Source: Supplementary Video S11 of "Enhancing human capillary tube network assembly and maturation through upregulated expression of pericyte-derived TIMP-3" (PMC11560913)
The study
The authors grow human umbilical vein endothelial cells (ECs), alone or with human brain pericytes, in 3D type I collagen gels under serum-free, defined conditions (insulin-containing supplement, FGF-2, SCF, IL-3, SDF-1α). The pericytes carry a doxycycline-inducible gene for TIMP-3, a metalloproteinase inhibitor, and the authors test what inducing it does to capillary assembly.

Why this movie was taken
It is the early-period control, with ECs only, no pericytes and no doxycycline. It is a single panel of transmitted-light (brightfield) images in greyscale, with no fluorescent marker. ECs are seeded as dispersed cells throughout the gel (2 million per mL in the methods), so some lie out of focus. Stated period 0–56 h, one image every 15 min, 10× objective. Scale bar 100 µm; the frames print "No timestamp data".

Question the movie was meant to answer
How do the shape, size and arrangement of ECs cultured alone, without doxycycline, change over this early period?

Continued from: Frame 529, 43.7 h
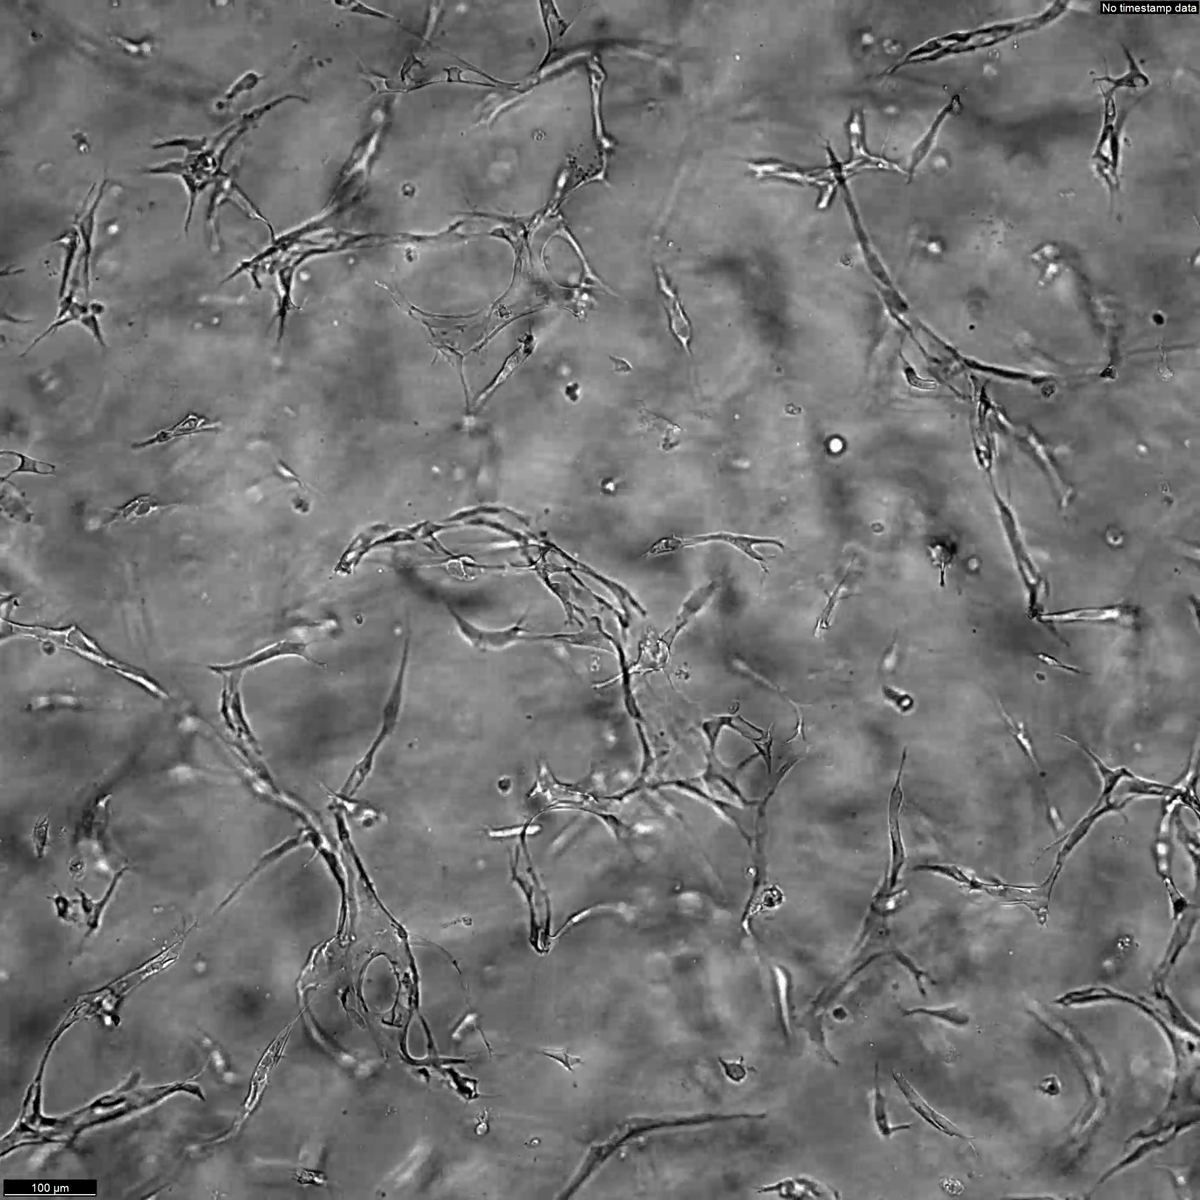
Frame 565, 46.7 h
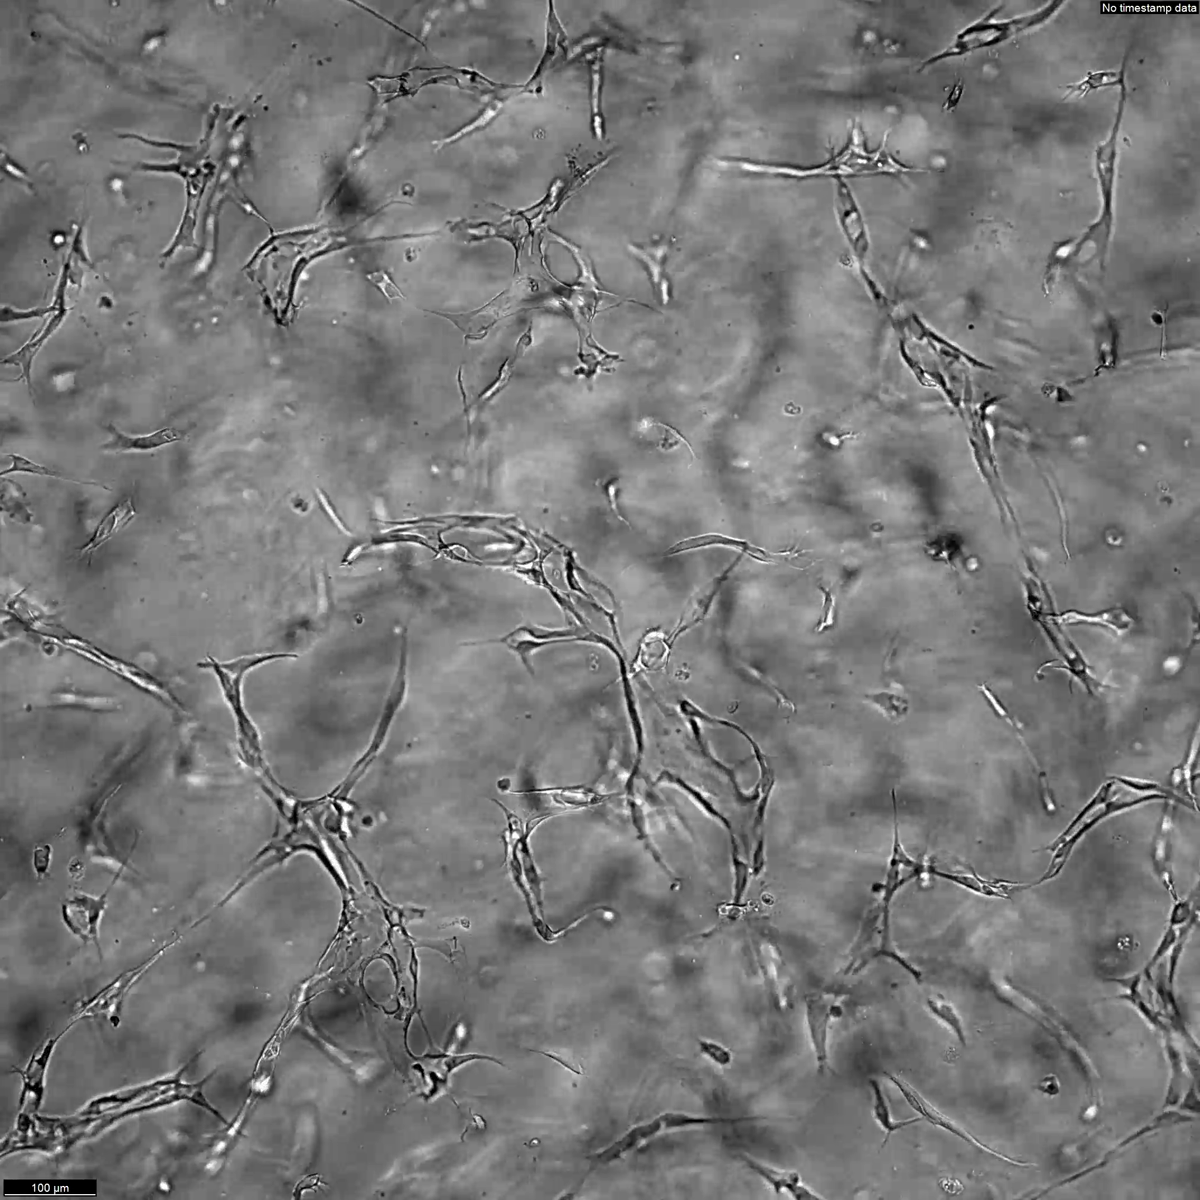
The endothelial cells are concentrating into fewer continuous cords while outlying arms withdraw. At lower right, the upright cell's body draws down, leaving a fine trailing process, and its base joins the neighbouring spindle by about 44.2–44.7 h; that spindle links to the right-hand cord, so they form one chain. Actomyosin probably pulls the cell body in, while junctions hold the new contact. The upper-right cord loses its rightward arm but captures a small cell at its lower end, and now runs more than 500 µm, almost straight, perhaps along tension-aligned collagen.

Losses continue: near the top, the vertical arm parts from the branched group, and the left-edge cord detaches from the Y-shaped cells, so that link was temporary.

The loop right of the central column lengthens to roughly 90 µm as its tail shortens, consistent with cells stretching around collagen. In the arch above, neighbouring strands now border a smoother, elongated clear space: a possible lumen, though a gap between cells fits equally well.

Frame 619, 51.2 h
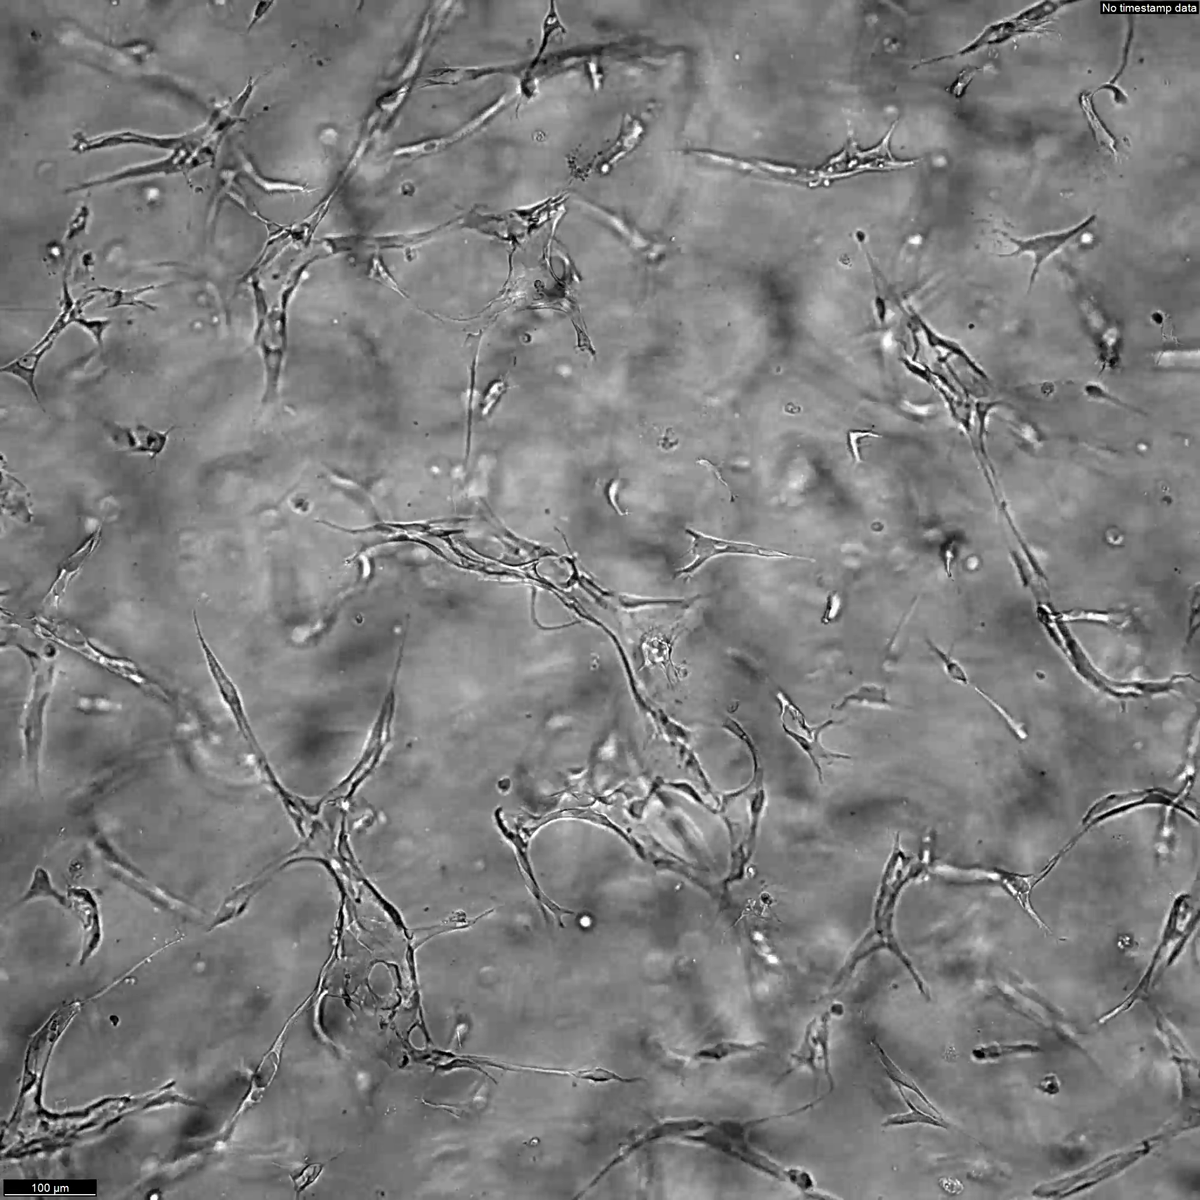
The endothelial cells are rebuilding the central network again, trading a small loop for a broader junction. The loop right of the column opens at its top by about 47.5 h. By 49 h the column's lower end, the former loop cells and the left-hand group appear to join, leaving an arched span that persists. Repeated opening fits a gap around collagen better than a sealed lumen; actomyosin pull and junction exchange probably drive the swap.

In the arch above, strands close in and the elongated clear space shrinks, weakening that lumen candidate. Beside the column, the clear-centred round cell loses its outward partner and turns spiky and granular, perhaps degenerating. A rounded clear space in the lower-left web persists without enlarging.

The upper-right cord sheds its top cell by about 48–49 h, but its lower end reaches rightward by 49.7 h. The web likewise gains a spindle, while the thread from the former triangle to the bottom-left cluster parts.

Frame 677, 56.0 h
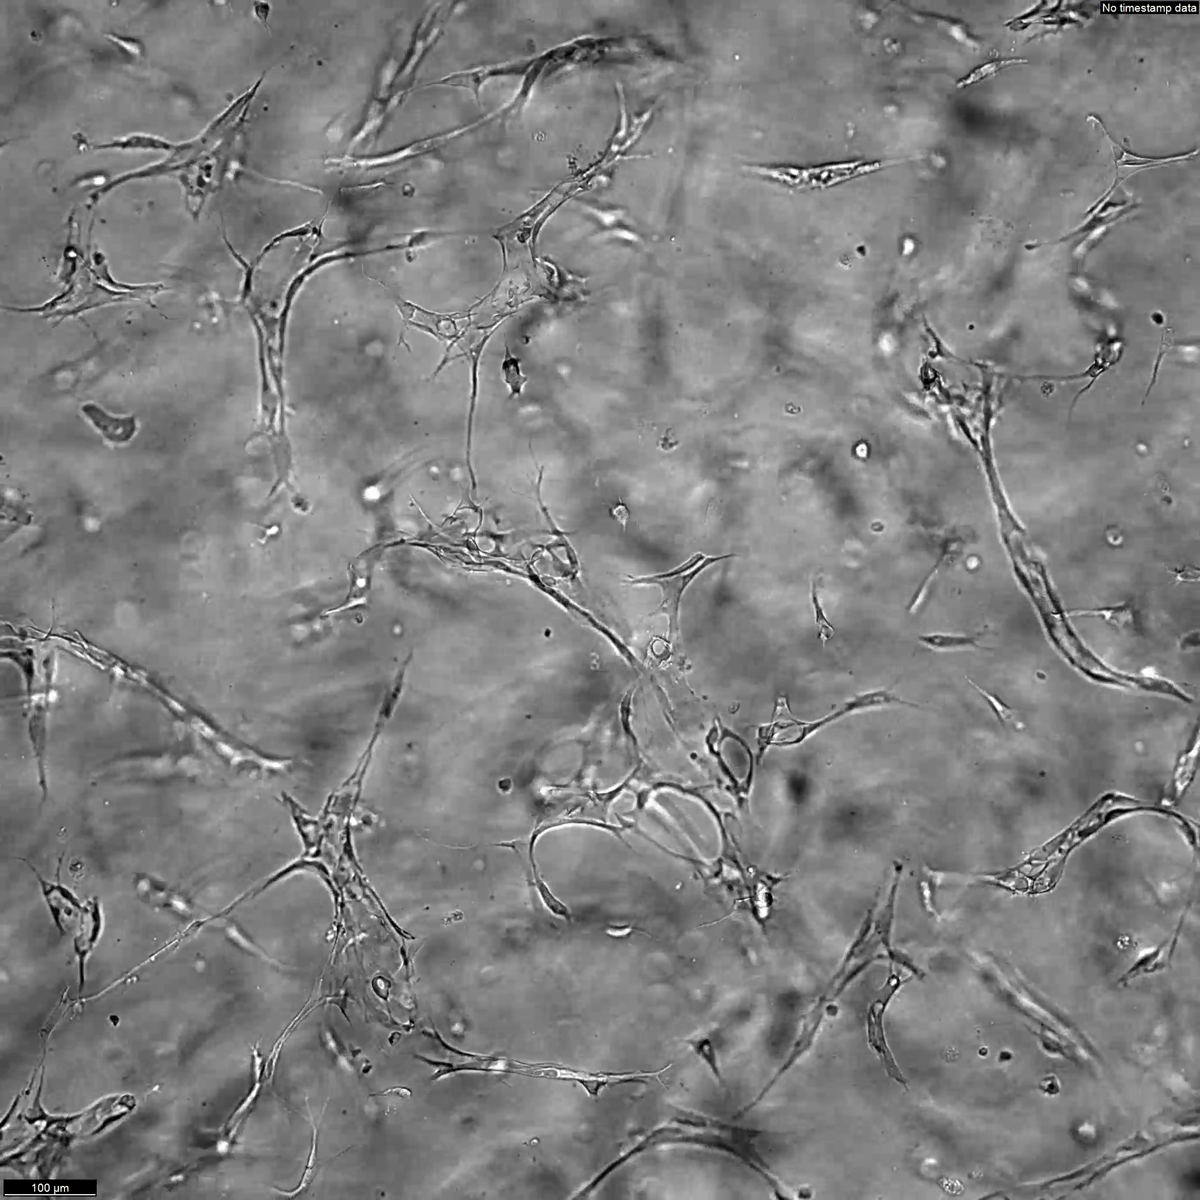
The endothelial cells end the early period with two candidate lumens at the base of the central network, though their cords stay unstable. The cells there border a smooth, rounded oval by about 52 h, and the hooked cell beside it curls into a closed ring by about 53.6 h. Both persist to 56 h. Smooth, taut walls would suit a fluid space, but curling around collagen would too, and lines still cross the oval. The upper-right cord's lower half also thickens with paired edges.

Elsewhere cells keep recruiting partners, probably by actin-driven reach and actomyosin pull: at lower right, the Y-shaped cell joins the cell below by about 52–53 h, and a spindle migrates up to its other arm by 55–56 h. The right-hand arch parts from its neighbour at 53.6 h, then rejoins more broadly.

The web's clear space has shrunk, so that candidate fails. The dark group above the centre exchanges its leftward link for an upper cell and by 56 h appears to drop a thin thread to the top of the central arch, joining two assemblies. Without pericytes, assembly remains a discontinuous set of cords.

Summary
Endothelial cells alone in collagen turned from scattered single cells into a discontinuous set of multicellular cords. At 0 h most were compact, 15–30 µm across, with short spikes. By 1.8–6.8 h they extended longer processes, polarised and formed provisional chains. Cords over 200 µm long were present by about 14 h, over 300 µm by 19.4 h, and one exceeded 500 µm by 46.7 h.

Assembly proceeded by trial and error: cells reached, joined, pulled, parted and often rejoined, sometimes through a different cell. Rac/Cdc42-driven actin extension, integrin grip, actomyosin tension and VE-cadherin junctions probably drive this cycle. In similar cultures, MT1-MMP clears collagen tunnels that guide cells and vacuoles fuse into lumens (PMC9441561), but neither process was resolved here. Most candidate lumens failed: the central ring closed around a gap by 18.8 h and filled in by 26.7 h. A smooth oval and a smaller ring at the base of the central network persisted from about 52–53.6 h to 56 h, but could be cells curled around collagen.

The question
The movie answers it partly. Shape and arrangement are clear: compact, dispersed cells (0 h) become spindles and short cords (14.9 h), then branched, longer assemblies (23.4 and 38.8 h). In a simple edge-based count, sharply focused objects under 50 µm fell from about 185 at 0 h to 93 at 14.9 h and 70 at 56 h. Structures over 200 µm rose from 2 to about 10 by 14.9 h, then stayed near 11–13, so later change was mostly remodelling. At 56 h these assemblies remain discontinuous, with isolated cells between them, and links keep turning over. Size is less clear. Individual cells lengthen and cords become longer and some thicker, but cell borders, volume and lumen width cannot be read without markers. In related work, tubes without pericytes widen and shorten over time (PMC9441561); general widening is not established here by 56 h. Out-of-focus cells also hide some connections, and the count depends on focus. One field describes ECs alone; it cannot show what pericytes or TIMP-3 would change.

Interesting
First, the central network broke by about 41.3 h and rejoined by 42.9 h along nearly the same route. This could mean that collagen tunnels or aligned fibrils store a path. The reconnection is fairly certain, the cause is not. In similar cultures, cells remodel inside existing tunnels without further MT1-MMP activity (PMC9441561), so an MT1-MMP inhibitor added just after a break should spare re-use of a tunnel but block fresh invasion. Reflection imaging and cleaved-collagen staining would show the path.

Second, cells repeatedly enclosed spaces by wrapping around gaps, and most of these later closed or opened. Such loops may be mistaken for lumens, or a few may mature into them; the late oval and ring are the cases to follow. I am confident of the wrapping, unsure of its outcome. Membrane labelling, confocal sections and a fluorescent dextran or labelled collagen would separate fluid from matrix.

Third, one spindle rounded up by 22.7 h, became two touching bodies by 23.2 h, re-flattened, and resolved into two separate cells by 25.8 h. Division during assembly is therefore likely, although DNA is unlabelled. That is notable because tube formation in related defined cultures is accompanied by an end to proliferation (PMC9441561); one cell may simply have finished a cycle begun before seeding. How often this happens was not measured. A histone reporter or EdU, with and without FGF-2, would test it.

